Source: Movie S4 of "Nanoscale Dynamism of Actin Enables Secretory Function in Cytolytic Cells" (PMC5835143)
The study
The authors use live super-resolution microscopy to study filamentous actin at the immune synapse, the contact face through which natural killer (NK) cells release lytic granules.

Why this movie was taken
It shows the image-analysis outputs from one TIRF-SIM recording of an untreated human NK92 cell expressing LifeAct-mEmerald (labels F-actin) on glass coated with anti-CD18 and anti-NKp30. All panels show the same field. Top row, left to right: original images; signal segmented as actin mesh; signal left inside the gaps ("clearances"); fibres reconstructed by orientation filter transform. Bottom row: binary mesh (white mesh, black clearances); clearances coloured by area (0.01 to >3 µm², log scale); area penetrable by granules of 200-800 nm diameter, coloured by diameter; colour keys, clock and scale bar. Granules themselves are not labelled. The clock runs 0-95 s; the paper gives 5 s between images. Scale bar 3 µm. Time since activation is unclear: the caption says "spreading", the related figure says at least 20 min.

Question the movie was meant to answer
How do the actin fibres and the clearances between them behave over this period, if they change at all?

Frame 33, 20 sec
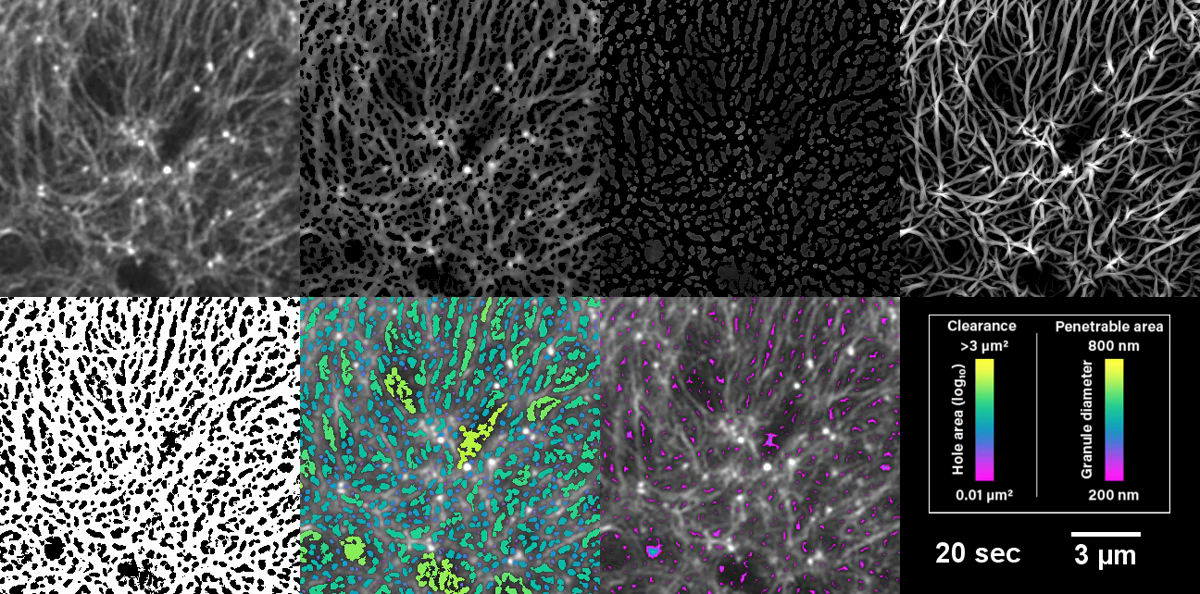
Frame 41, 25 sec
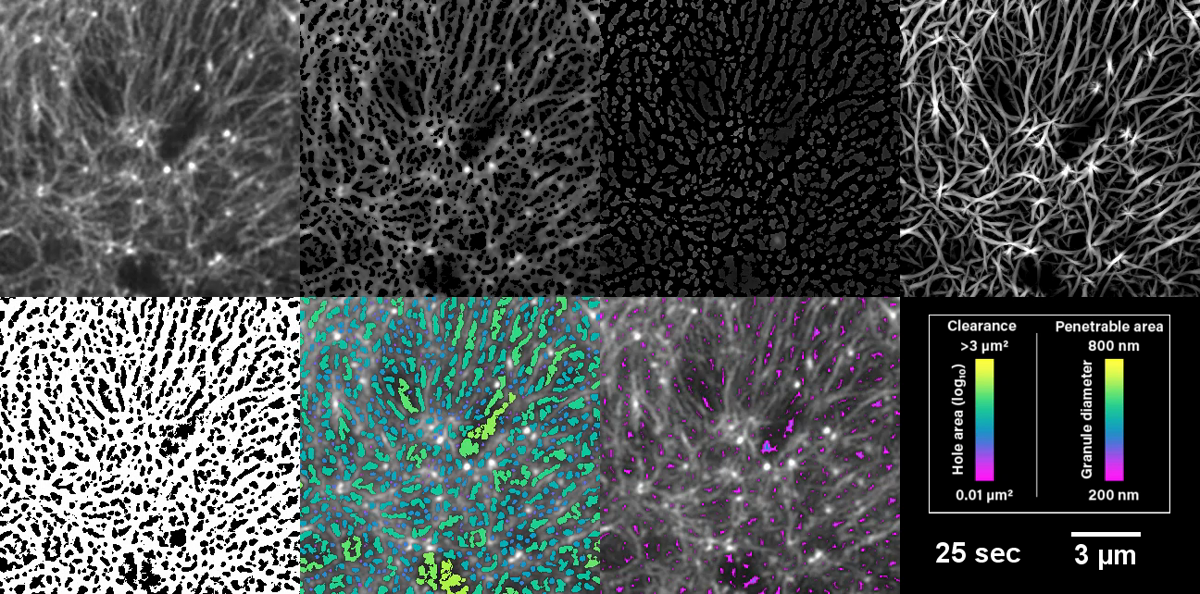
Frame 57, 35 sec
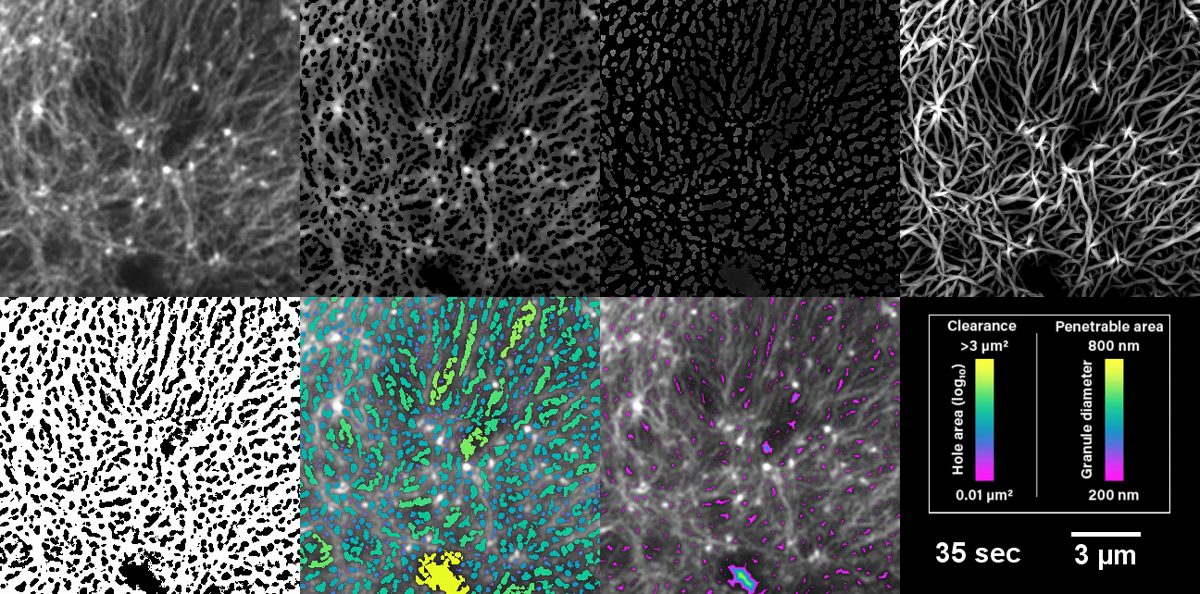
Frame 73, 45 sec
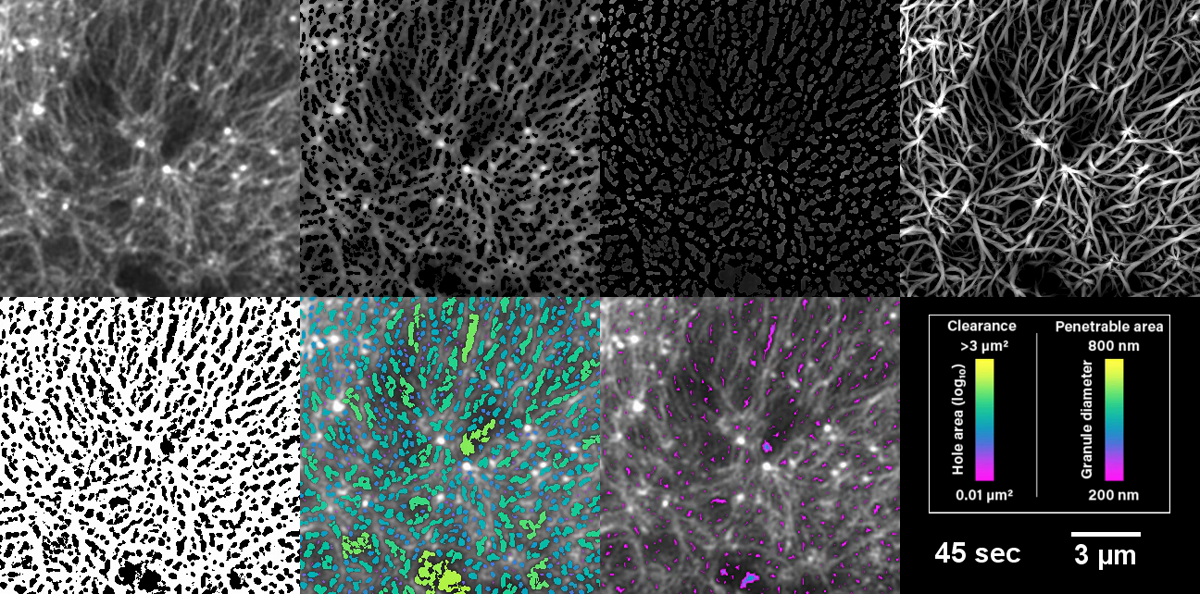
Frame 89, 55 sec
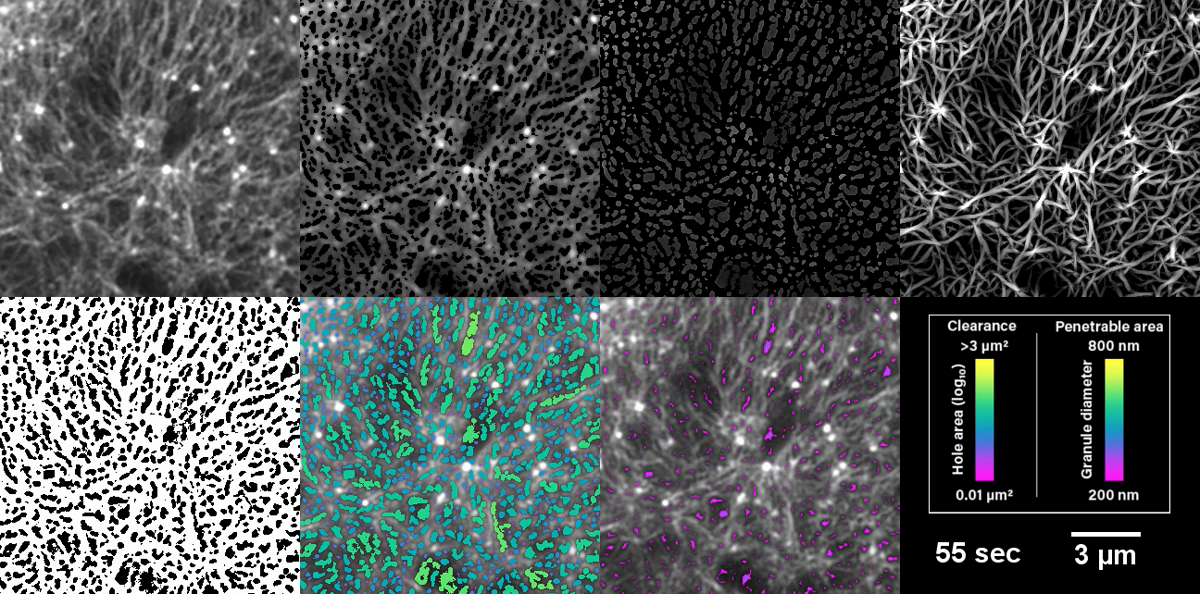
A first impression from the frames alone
The emptiest end of a passage stays pinned to the brightest actin focus. From about 20 s the lower tip of the cleft meets the central node and stays there as the rest of the cleft lengthens, shortens and changes outline. By 90-95 s the darkest core lies close to the node. A very actin-rich spot next to a very actin-poor one suggests local coupling: the node could pull filaments in, use up local actin or nucleators, or hold diverging fibres apart. The pairing is seen; the coupling is inferred. Local membrane lift beside a tight contact would give a similar pattern.

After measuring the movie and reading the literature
A lasting actin gap beside a lasting node
In one killer cell a dark gap in the actin mesh stays about half a micrometre from one bright, immobile actin spot, but 15 lasting gaps in that cell were not clearly closer to lasting bright spots than chance allows, so the pairing does not show that one holds the other.

No test available here can show cause: this is one cleft-node pair in one cell, with no membrane channel and no perturbation. The one test that could be run, whether gaps sit near foci more than chance, found no clear excess.

What is seen: the reader noted a dark cleft in the synaptic actin mesh whose lower end stays by a bright node. In 16 of 16 images from 20 to 95 s the cleft's node-side edge lies 0.43-0.60 µm from the node centre, and the tip scatters by about 40 nm. A longer movie of the same cell still shows the pair at 180 s, with a looser gap of 0.60-1.05 µm.

Parts of the description fail. The edge was already 0.63-0.70 µm away in the three usable images before 20 s and never touches the node. The emptiest point starts at the far end, wanders, lies 0.95-1.5 µm from the node at 55-95 s, and moves to 1.4-1.9 µm at 115-180 s. The node is brightest or second brightest in the panel, not throughout the cell.

Foci and gaps here hardly drift, so two long-lived neighbours would look pinned without acting on each other. If foci emptied or propped open their surroundings, gaps should cluster near them. In this cell 6 of 15 persistent gaps have a persistent focus within 0.7 µm, against 39 ± 12% for random positions, and edges near foci are not steadier within a gap. Results the other way are weaker but real: gaps nearer to foci have steadier edges overall (rho -0.29, about 1% of the null), and bright foci are slightly nearer to gaps than random in the median (10 of 10 images, same cell), as are persistent foci (1.22 against 1.43 µm). The node is also nearer to a large gap than most panel foci. A modest coupling is therefore not excluded.

The best inference is two stationary neighbours. The dark patch may partly be membrane lifted from the glass: the authors warn of this, and in another cell 4 of 4 dark holes stayed in place through Arp2/3 inhibition and washout. This is untested for the cleft.

The paper shows the pair in Fig. 3D region 2 and Fig. S3J without discussing it in the text read. It reports foci as fibre nodes without preferred location, 3.06% lasting beyond three minutes, and more large clearances when CK666 removes foci. Related nodes and asters are known in other cells. What remains new is one measured pairing. Focus-to-gap distances across many cells with a membrane channel would decide it.

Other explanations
(a) Uneven membrane contact: membrane lifted out of the evanescent field in the cleft, close contact at the focus. About 20% as cause of the pairing. For: the paper warns that uneven NK membrane gives artefactual F-actin-poor areas; in another cell 4 of 4 dark holes kept their places through CK666 and washout, hole/ring ratio 0.44-0.76, which also fits stable organelle or cortex features. Against: no direct evidence; no membrane or IRM channel for this cell, so untested.
(b) Local coupling: the node pulls filaments in, depletes actin or nucleators, or props fibres apart. About 14%. For: stable node-side edge, fibres meeting at the node, the between-gap edge correlation and the slightly shorter distances in checks. Against: no significant excess of near gaps, no within-gap edge effect, no step-to-step co-variation; the node moved about 2-3 px toward the cleft late (about 1 px of it drift) and the tip did not retreat. Deciding tests (ablation, separate myosin II and Arp2/3 inhibition on such a pair) cannot be run here.
(c) Display, reconstruction or threshold artefact: about 1%. The cleft and node are visible in mmc7, mmc6 and Fig. 3D, but these share one recording. SIM side-lobes could darken the rim of a focus, not a 3 µm cleft (inference).

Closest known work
Nearest: PMC5835143 (opened; source): same recording, node-like foci including rare ones over 3 min, and large clearances; left as new is only the measured focus-to-gap distance, in one cell, with no clear excess. PMC5316839 (opened, passages; HeLa): Arp2/3-dependent stars and asters with bright centres and radiating filaments; no focus-pinned gap in the passages read. PMC5708734 (opened, passages): Arp2/3-dependent clusters linking filaments as nodes, moving in a myosin II-dependent way; here the node hardly moves. Search abstracts only, not opened: PMC4355629 and PMC6917489 (actin foci in T and B cell synapses); PMC3172191 and PMC3172219 (NK granule secretion through actin-poor areas); PMC6171965 (modelled actomyosin asters).

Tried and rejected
Two versions of the edge-stability script ended without results and are not used. The whole-window correlation of edge steadiness with focus distance (rho -0.43; 3.5, 2.7, 2.7, 2.3, 0.9 per µm with rising distance) was in the reader's favour but included a 23 µm² shading region; repeated in the central zone without it and with a null, rho fell to -0.29. My foci count in mmc8 fell only modestly under CK666 (468 to about 330-400), so it does not reproduce the paper's loss of foci; only hole persistence is used, and that is not a clean test of gaps without foci. Brightest quarter of foci within 0.6 µm of a gap: above random in 3 of 10 images, below in 7. Brightness coupling is weakly tested because the node is near saturation.

